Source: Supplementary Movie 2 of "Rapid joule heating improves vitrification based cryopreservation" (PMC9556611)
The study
The authors load cells, Drosophila embryos or rat kidney slices with cryoprotectant, plunge them into liquid nitrogen on a stainless steel sheet or mesh, then rewarm them by sending a voltage pulse through the metal. They test different cryoprotectant concentrations and warming conditions.

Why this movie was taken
To watch for ice in embryos during rewarming. Wild-type (WC1b) Drosophila melanogaster embryos, about 22 h old, dechorionated and permeabilised, were loaded with 21% ethylene glycol + 9% sorbitol, the lowest of four concentrations tested, and laid as a monolayer on woven steel mesh. The mesh is taken out of liquid nitrogen and given one 290 V, 1 ms pulse; the pulse time within this clip is not stated. Single greyscale view through a dissecting microscope, no fluorescent marker: in embryos, white is read as ice and dark as melted. 3000 frames per second; 300 frames, about 100 ms (printed counter 3361 to 3660). No scale bar; mesh wires 30 µm, openings 38 µm; embryos roughly 180 × 500 µm.

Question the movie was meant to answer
Does the appearance of the embryos change during rewarming, and if so how and when?

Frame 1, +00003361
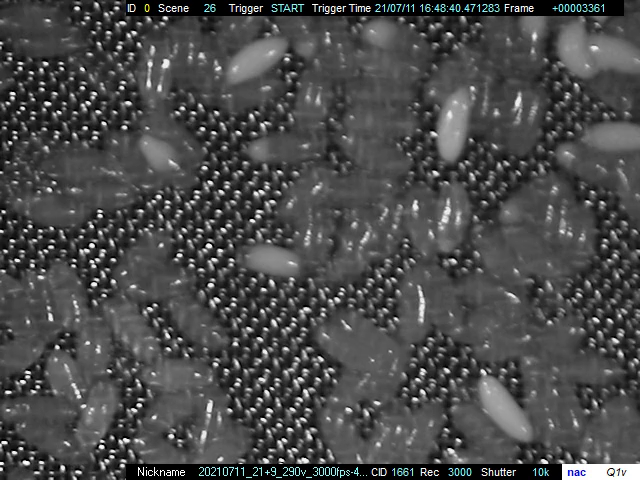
Each embryo here is close to hatching: at about 22 h it is essentially a folded larva, with differentiated muscle, nerve, gut and tracheae, sealed inside a vitelline membrane whose waxy barrier has been permeabilised. Ethylene glycol entered through that barrier. Sorbitol, which generally crosses membranes less readily, probably acted mainly by drawing water out. Together they thicken the remaining water so that, on fast cooling, it can set as glass instead of crystallising. Ice is dangerous because growing crystals can tear membranes and tissue. Even a glassy embryo can form ice during warming if it passes too slowly through the temperatures where crystals nucleate and grow. The pulse heats the steel, which must then warm the embryos by conduction, and this weakest cryoprotectant mix tests that race.

The population is already divided. Most embryos, many lying in clusters, are grey and translucent, whereas roughly ten are wholly or partly white, as expected where many small crystals scatter light. Some whiten at only one end, so ice may be uneven within an embryo. Uneven permeabilisation or loading could explain the split. The grey embryos may be glassy, or hold too little ice to scatter; a single frame cannot distinguish these from melted, nor show whether the pulse has fired.

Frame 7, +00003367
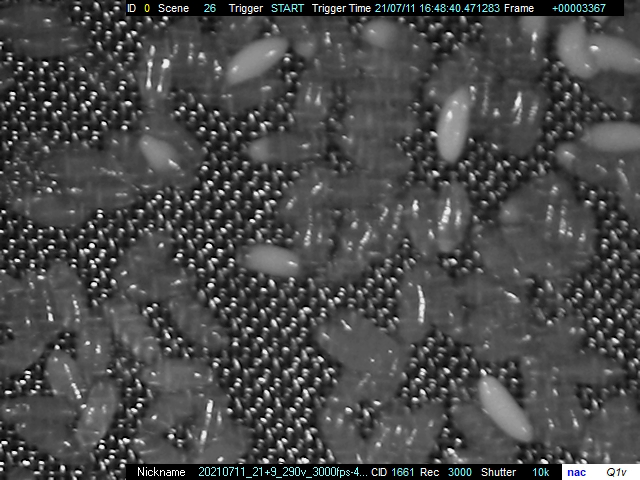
The embryos hold their state over these 2 ms. The white ones stay white, the grey ones stay translucent, and in the embryo that is white at only one end the icy region neither advances nor retreats. Any ice present is therefore not visibly growing or melting on this timescale, as expected if the tissue is still cold enough that water molecules can barely rearrange at a crystal surface.

This fits a pulse that has not yet fired, but does not prove it. The 1 ms pulse heats the wires first, and in 2 ms heat would diffuse only roughly 20 µm into watery tissue, a small part of an embryo about 180 µm thick. Early warming at the underside could therefore go unseen from above. The stillness also leaves open whether the grey embryos are glassy or contain ice too sparse or fine to scatter.

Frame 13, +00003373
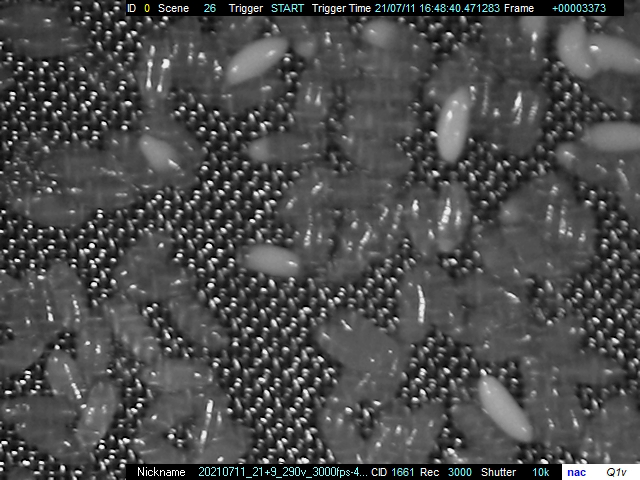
The embryos still hold their state: after 4 ms in all, no grey embryo has whitened and no white one has cleared, and the partly white embryo keeps its icy end where it was. Neither crystal growth nor melting is therefore detectable from above, which still fits tissue cold enough to lock water in place.

The longer wait only slightly strengthens the case that the pulse has not fired. Even had it fired at the first frame, heat would by now have spread only about 25 µm into glassy or watery tissue. Crystalline ice conducts heat several times better than glass or liquid water, so the white embryos could warm deeper in the same time, though melting them would also absorb latent heat. Their unchanged whiteness cannot exclude early warming against the mesh, and the state of the grey embryos remains unresolved.

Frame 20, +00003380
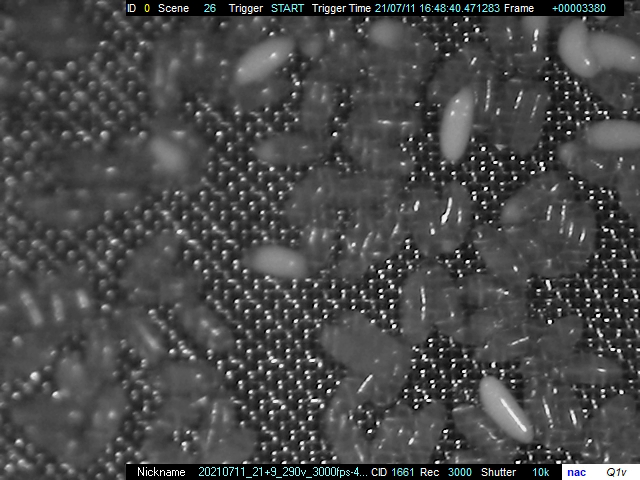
The embryos mostly keep their icy or translucent states, but the mesh carrying them now moves abruptly. It is still until about +3374, then shifts and flexes over the next 2 ms, taking one side out of focus. The likeliest cause is the pulse: steel heated within a millisecond expands and, if clamped, must buckle. Magnetic force from the current or a mechanical jolt could also move it, so this is the first hint of firing, not proof.

The embryos ride along without visibly detaching, and the well-focused icy ones stay white from end to end. That fits heat having only begun to enter from the wires, reaching perhaps 20 µm, so the upper tissue should still be cold. One possible exception is a small embryo left of centre: its icy end stands about 30% less bright above the rest of its body than before the jolt, while the body itself is unchanged. A tapering end is thin and could warm first, but slipping focus could also dull it, so this is at most a hint of melting. No grey embryo has clearly whitened, so there is no visible ice formation on warming yet.

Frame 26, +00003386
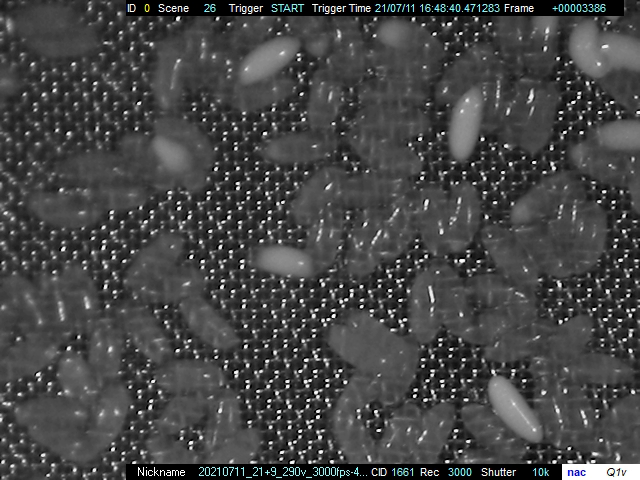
The first ice is probably melting. As the mesh swings back into focus, mostly over the last millisecond, the small embryo left of centre is sharp again, yet its icy end has lost about half of its excess brightness over the rest of the body, which is unchanged. A pale end on an embryo near the right edge has faded too. Defocus can no longer explain this, so the fainter ends seen at the jolt were at least partly real loss of ice. Both are tapering ends, thin and close to the wires, where incoming heat would arrive first.

That makes a pulse near +3374 considerably more likely, though the rebound of a springy sheet alone would also fit a mechanical kick. In about 4 ms heat would reach some 30 µm into a glassy or watery embryo, and farther through better-conducting ice. Wholly white embryos dim only slightly, and the partly white one at left keeps a compact icy region, so their bulk is still below melting, with latent heat or poor contact with the wires possibly slowing it. No grey embryo has whitened, so there is no visible ice formation on warming.

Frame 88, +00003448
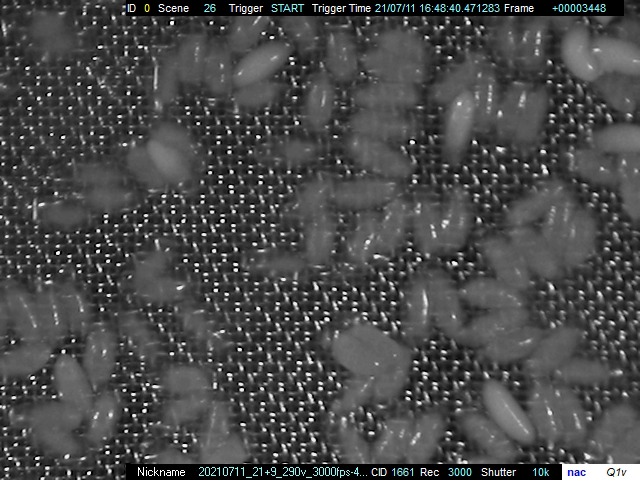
Two opposite changes now run side by side: embryos that began icy are melting, and many that began translucent are whitening. Over these roughly 21 ms the isolated white embryo near the middle fades almost to grey. The upright one to its right dims mainly at its lower end, which may touch the mesh more closely, and the lower-right embryo dims too while still in good focus. The small embryo's icy end was gone by about +3390. Gradual fading is expected if crystals melt over a range of temperatures in cryoprotectant-rich tissue. A pulse near +3374 now fits well: 25 ms would carry heat about 75 µm, nearly half an embryo's thickness.

Meanwhile the once translucent embryos pale steadily, chiefly after about +3415. Nearly half of that tissue, mostly in the centre and right-hand clusters and including the touching pair below centre, becomes at least 15% brighter and hides the mesh more, while the bare mesh changes much less. Neighbouring icy embryos darken over the same time, so lighting or focus is a poor explanation. The likeliest cause is devitrification: glassy tissue warms too slowly through the range where ice nucleates and grows, although coarsening of fine ice already present would look the same.

Clusters also resolve into separate embryos, probably because a film of solution between them melts or drains.

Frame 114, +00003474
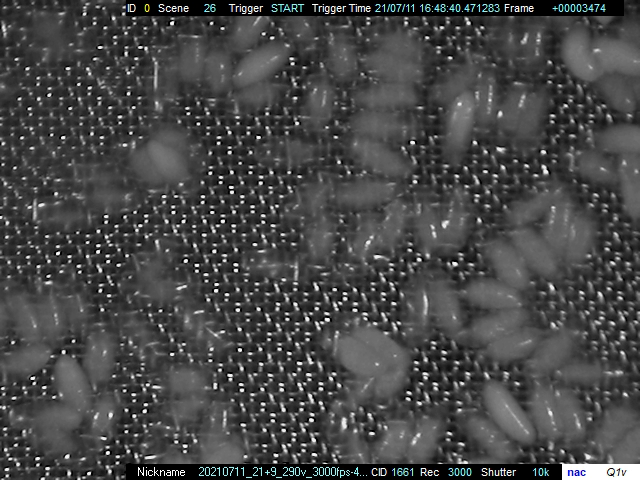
Melting and whitening still overlap, at different rates in different embryos. Over these 9 ms the lower-right embryo and the partly white one at left dim a little further, and the upright embryo keeps fading, with its upper end the brighter remnant. Those at the upper-right edge dim as well but remain paler than their neighbours. Heat has had about 33 ms since the likely pulse, enough to travel some 85 µm. Melting probably lags where an embryo holds more ice or touches fewer wires.

The embryos that paled on warming are now dividing. At left and in parts of the centre several are clearing and let the mesh show through, which favours ice formed or coarsened during warming and now melting, although a thinning film could add to the effect. The right-hand cluster and the touching pair below centre instead keep whitening, by roughly 5 to 10%, so they seem to be passing later through the same sequence. In the cluster, the haze between neighbours also gives way to dark gaps and sharp outlines, as expected if frozen solution there melts or drains. The embryos keep their shape, but clearing says nothing yet about survival.

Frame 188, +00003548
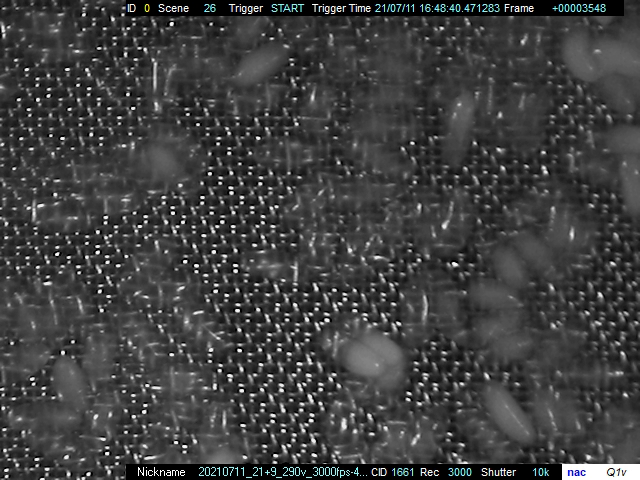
Melting now sweeps through most of the monolayer, roughly 58 ms after the likely pulse, when heat should have travelled about 110 µm, well over half an embryo's thickness. Across the centre, top and left, embryos that hid the mesh 25 ms ago have become nearly transparent, with distorted wire glints visible through them. Their earlier paleness therefore probably came largely from fine ice, with film loss at most a contributor. Most of this clearing is over by about +3523; the right-hand cluster, which stayed pale until about +3500, then fades more slowly.

A touching pair below centre lags furthest: it goes on whitening until about +3523 and then holds its whiteness while its surroundings clear, losing a little only at its outer left end. Its rise began with that of its neighbours, so the pair seems to follow the same course of ice forming or coarsening and then melting, only later and further. It may be stacked or poorly touching the wires, so it lingers at temperatures where crystals grow.

The lower-right embryo and those at the upper-right edge also still hold ice, so rewarming is uneven between embryos.

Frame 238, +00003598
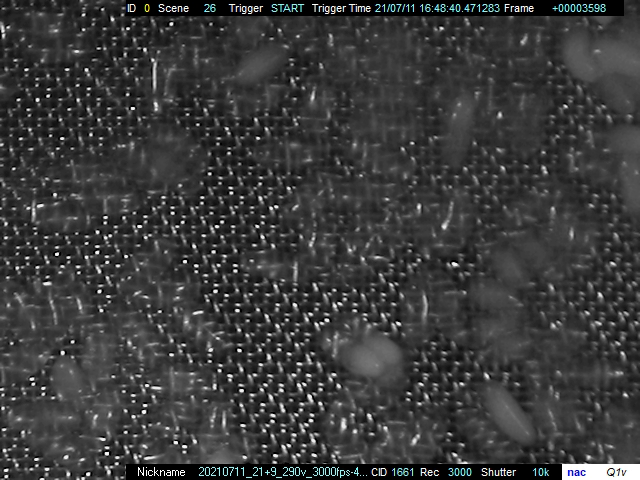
The remaining icy embryos keep melting, about 75 ms after the likely pulse, when heat should have spread roughly 130 µm. The partly white embryo at left loses most of its remaining icy patch, chiefly before about +3582, leaving only a faint haze. The upper-centre embryo and the right-hand cluster also fade, while neighbours that had already cleared change little and none newly whitens. The lower-left embryo dims no more than the bare mesh around it, so its change need not be ice.

The touching pair below centre turns from whitening to fading at about +3560. Both members dim by a tenth or more, most strongly at their outer left end, while the tissue against their right-hand side clears, so the ice that formed or coarsened there during warming is probably starting to melt. The pair, the lower-right embryo and those at the upper-right edge remain the palest. They probably hold more ice or touch fewer wires, and as the steel gives up its heat, the temperature difference driving warming shrinks. Their longer stay in a partly frozen state allows crystals to coarsen, so they would be the likeliest to be injured, though this clip cannot show survival.

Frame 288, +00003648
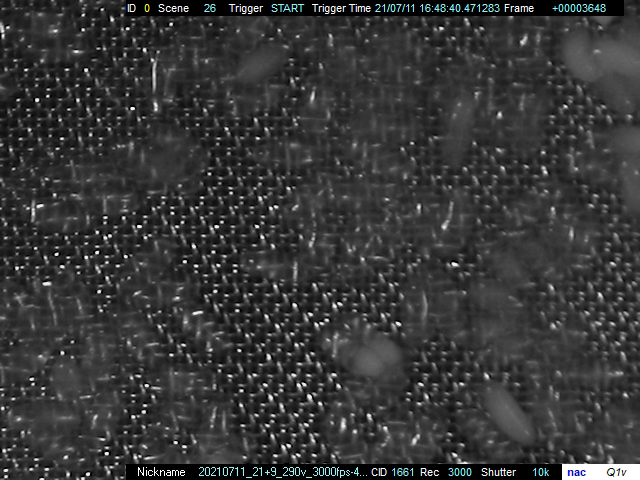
The last frozen embryos are still giving up ice, about 91 ms after the likely pulse, when heat should have spread roughly 145 µm, most of an embryo's thickness. The right-hand cluster fades to faint haze with wires showing through, and the upright and upper-centre embryos dim a little further, all gradually. The lower-left embryo fades as well, but the bare mesh beside it dims by a similar amount, so changing haze or lighting may account for much of that. The touching pair loses its whiteness from the outer left side, leaving two smaller pale lobes toward the right. Their ice probably lasts longest where the embryos overlap or lie farthest from hot wire.

The lower-right embryo and those at the upper-right edge change least. Cooling steel, poor contact or more ice could explain this. Some remaining paleness might instead be light scattered by gut contents, gas-filled tracheae or damaged tissue, although same-age neighbours cleared almost completely. No embryo newly whitens, so most of the monolayer looks melted, but complete melting of these stragglers is not shown.

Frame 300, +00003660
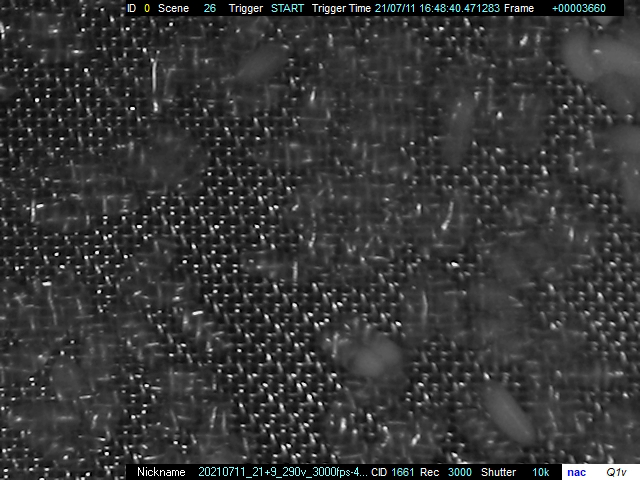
The last icy embryos are still melting slowly as the clip ends, about 95 ms after the likely pulse. Over these final 4 ms the touching pair dims a little and the seam between its two pale lobes softens, so some ice probably remains there and is still shrinking. The lower-right embryo and those at the upper-right edge fade slightly at most. The already cleared embryos hold steady and none refreezes or whitens, suggesting the monolayer has stayed above melting even as the steel gives up its heat.

Across the clip, then, the embryos' appearance does change. A few carried ice from the start and lost it, thin ends first. Many others began translucent, then seem to have gained or coarsened ice during warming before clearing, and the touching pair took longest. Most cleared within about 50 ms of the likely pulse, while stragglers outlast the recording. This weak cryoprotectant mix therefore did not keep every embryo ice-free. Whether those that froze survive cannot be read from their clarity.

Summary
Each late embryo is a nearly hatched larva whose remaining water should set as glass if cryoprotectant and cooling suffice; otherwise it crystallises and scatters light. At +3361 most embryos were translucent, but about ten were wholly or partly white with ice. They stayed unchanged until the mesh jolted at about +3374 (4 to 5 ms in), the probable pulse. The icy end of one small embryo was half gone within 4 ms and vanished by about +3390, but thicker embryos took tens of milliseconds as heat passed in from the wires. By +3448 (29 ms) most icy embryos were dimming, while nearly half of the initially translucent tissue had turned paler, probably with ice formed or coarsened on warming. Left and central embryos then cleared first; the right-hand cluster stayed pale until about +3500. Most were clear by about +3523 (54 ms). One touching pair whitened until then and faded only from about +3560. At +3660 (100 ms) that pair, the lower-right embryo and those at the upper-right edge remained pale, so melting was uneven and perhaps incomplete. Survival was not shown.

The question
Yes, embryo appearance changes, and the movie answers this clearly for visible ice but only partly for mechanism. Pre-existing ice is lost after the jolt, within milliseconds at thin ends and gradually in whole embryos: compare +3373, +3386, +3448, +3598 and +3660. Many grey embryos instead pale by +3448, then become nearly transparent by about +3523. The kymograph supports both courses: the upright icy embryo fades at its lower end by about frame 155 and more slowly above, and tissue just above it pales around frames 60 to 110, then darkens. The bare mesh changed little while the embryos paled, so lighting is a poor explanation. Late in the clip haze or lighting does shift at lower left, so fading there is less certain. The pulse time is inferred, temperature is unmeasured, and film loss may contribute. Complete melting of the stragglers is not shown.

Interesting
First, translucent embryos pale before clearing. Glass may be crystallising on warming, or invisible fine ice coarsening; I am confident the change is real, less sure which. In the companion movie with 27% ethylene glycol, few translucent patches paled (at most 8%, against 47% here) and clearing came sooner, as expected if stronger cryoprotectant suppresses ice, though that is one clip each with different focus. Time-resolved X-ray diffraction during the pulse would separate the two explanations.

Second, ice differs between embryos and sometimes occupies only one end at +3361. Uneven permeabilisation or internal barriers to cryoprotectant could explain this; the pattern is clear, the cause a guess. A permeability dye imaged in each embryo before cooling, then matched to its ice, would test it.

Third, timing varies widely: thin icy ends clear in milliseconds, the upright embryo dims first at its lower end, and the touching pair whitens longest and keeps ice at its right-hand lobes. Wire contact may set local warming rate; heat-transfer modelling of similar embryos on a nylon mesh found faster rewarming with larger contact area [PMC8065140]. I am moderately confident. Deliberately single, touching and stacked embryos, filmed with thermal sensors and scored for hatching, would test whether contact predicts ice and injury.

